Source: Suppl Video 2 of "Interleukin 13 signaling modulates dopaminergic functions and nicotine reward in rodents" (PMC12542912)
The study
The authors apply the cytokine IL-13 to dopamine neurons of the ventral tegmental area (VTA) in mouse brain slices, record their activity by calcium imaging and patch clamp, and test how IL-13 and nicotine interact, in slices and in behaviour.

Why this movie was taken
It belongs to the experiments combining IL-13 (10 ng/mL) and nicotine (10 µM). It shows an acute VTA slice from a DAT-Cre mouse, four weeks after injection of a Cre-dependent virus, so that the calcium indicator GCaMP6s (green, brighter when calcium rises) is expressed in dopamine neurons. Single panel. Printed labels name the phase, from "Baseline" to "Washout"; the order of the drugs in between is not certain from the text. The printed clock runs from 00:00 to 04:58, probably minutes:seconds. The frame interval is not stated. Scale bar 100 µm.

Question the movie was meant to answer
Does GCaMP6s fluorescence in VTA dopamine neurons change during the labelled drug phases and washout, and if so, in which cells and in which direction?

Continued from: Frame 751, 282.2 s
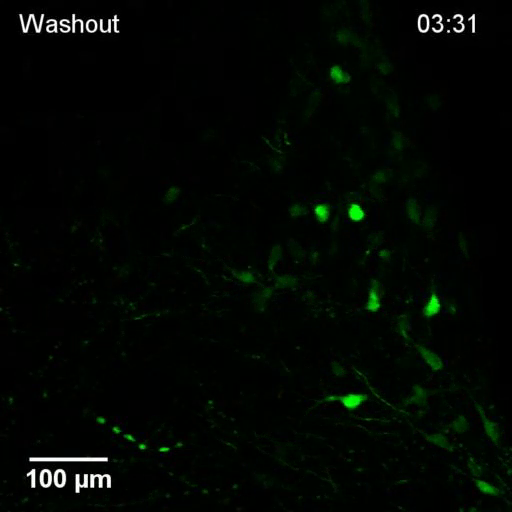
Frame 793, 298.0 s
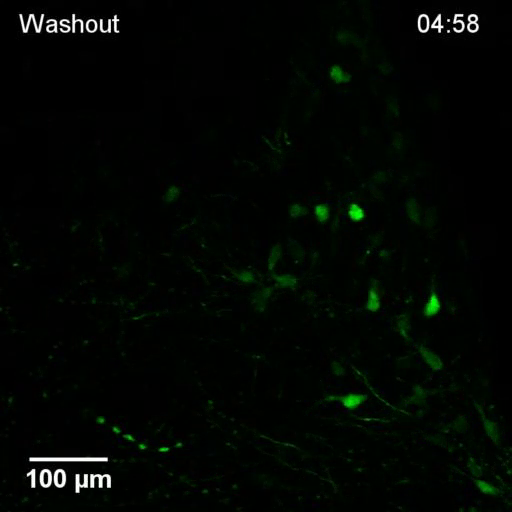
The dopamine neurons end washout with lower calcium signal than they had when it began, and several keep fading. The round ventrolateral neuron and the oval cell at the end of the oblique dendrite fade almost into the background. The ventral bright neuron and the more medial of the two round bright somata also dim, by roughly a third, so even intense cells retained some room to change. The elongated neuron medial to the bright lateral cell falls through about 04:38, then partly rebounds by 04:58, so it can still change calcium, probably through pacemaking or local input.

The oval cell's nearest dendrite fades with it while the farther stretch stays clear, and another ventral neurite emerges, again pointing to focus drift. Bleaching or rundown may add to it.

Signal fell by roughly 30–40% within the nicotine, IL-13 and washout recordings, against about 6% in baseline. Two shared rises stand out, both across unrecorded pauses: one after nicotine was added and one after washout began. The first is the clearest candidate drug effect; the second did not last. Lingering IL-13 signalling remains possible, but separating it from drift needs a time-matched vehicle control.

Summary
VTA dopamine neurons in this slice generate slow calcium transients on their own. At baseline (0–54 s) the spindle-shaped neuron oscillated about every 45 s along its soma and dendrites, and the round ventrolateral neuron produced repeated transients that a second soma about 200 µm away shared. Nicotine was added off camera. When imaging resumed (82 s), most somata were brighter, by a median near threefold, and several neurons barely visible before shone along their dendrites. This shared rise faded over the recording (to 135.5 s), cell by cell, while transients re-emerged, as desensitising nicotinic receptors would produce. IL-13 was also added off camera. At the start of its recording (163 s) cells had shifted both ways; most then lost signal by 217 s. At the start of washout (244.6 s) many were brighter again, though the multipolar neuron had dimmed, and most then faded by 298 s. Focus drift is evident, because neurites sharpened as others disappeared, and bleaching or rundown may add to it.

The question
The movie answers this partly. GCaMP6s signal rises across most somata between baseline and nicotine (23 of 26 followed), then falls through the nicotine phase. In IL-13 it falls in most cells (163–217 s), clearly in the round and oval ventrolateral neurons, the spindle-shaped ventrolateral neuron and the small soma above the ventral bright neuron, while the elongated neuron stays up until about 03:30. After washout begins, 16 of 26 are brighter than at the end of IL-13, four are dimmer, and the gain is lost over the recording. The nicotine rise is the best-supported drug effect: the beaded neurite did not brighten, which argues against an illumination or display change, but part may be refocusing. Inhibition by IL-13 is possible. In the paper's other video, of IL-13 without nicotine, field signal roughly halves across the pause, although that slice had already faded by about a quarter at baseline. The steps occur in unrecorded pauses, and whether nicotine stayed in the bath during IL-13 is unstated. A time-matched vehicle recording is needed.

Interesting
First, the spindle-shaped neuron's baseline oscillation engages its dendrites and is about 45 s long, far slower than pacemaking; it is weaker and less regular afterwards. It could come from rhythmic bursting or from release of stored calcium. I am confident of the rhythm, not its cause. Cell-attached recording during imaging, with blockers of calcium channels or stores, would test it.

Second, the round ventrolateral neuron and the dim soma overlying the elongated neuron, about 200 µm apart, rise together at baseline and again in IL-13 (correlation 0.87 in each), far less so in nicotine. Shared synaptic input or coupling could explain this, and nicotine may mask or disrupt it. The co-activity is well supported, the mechanism is not. Paired recording with synaptic and gap-junction blockers would separate these.

Third, signal faded by 30–40% within each later recording but by about 6% at baseline, and often returned after a pause. Desensitisation, light-dependent suppression, reversible bleaching and drift all fit in part. Repeated drug-free epochs with z-stacks and a calcium-insensitive marker would tell them apart.

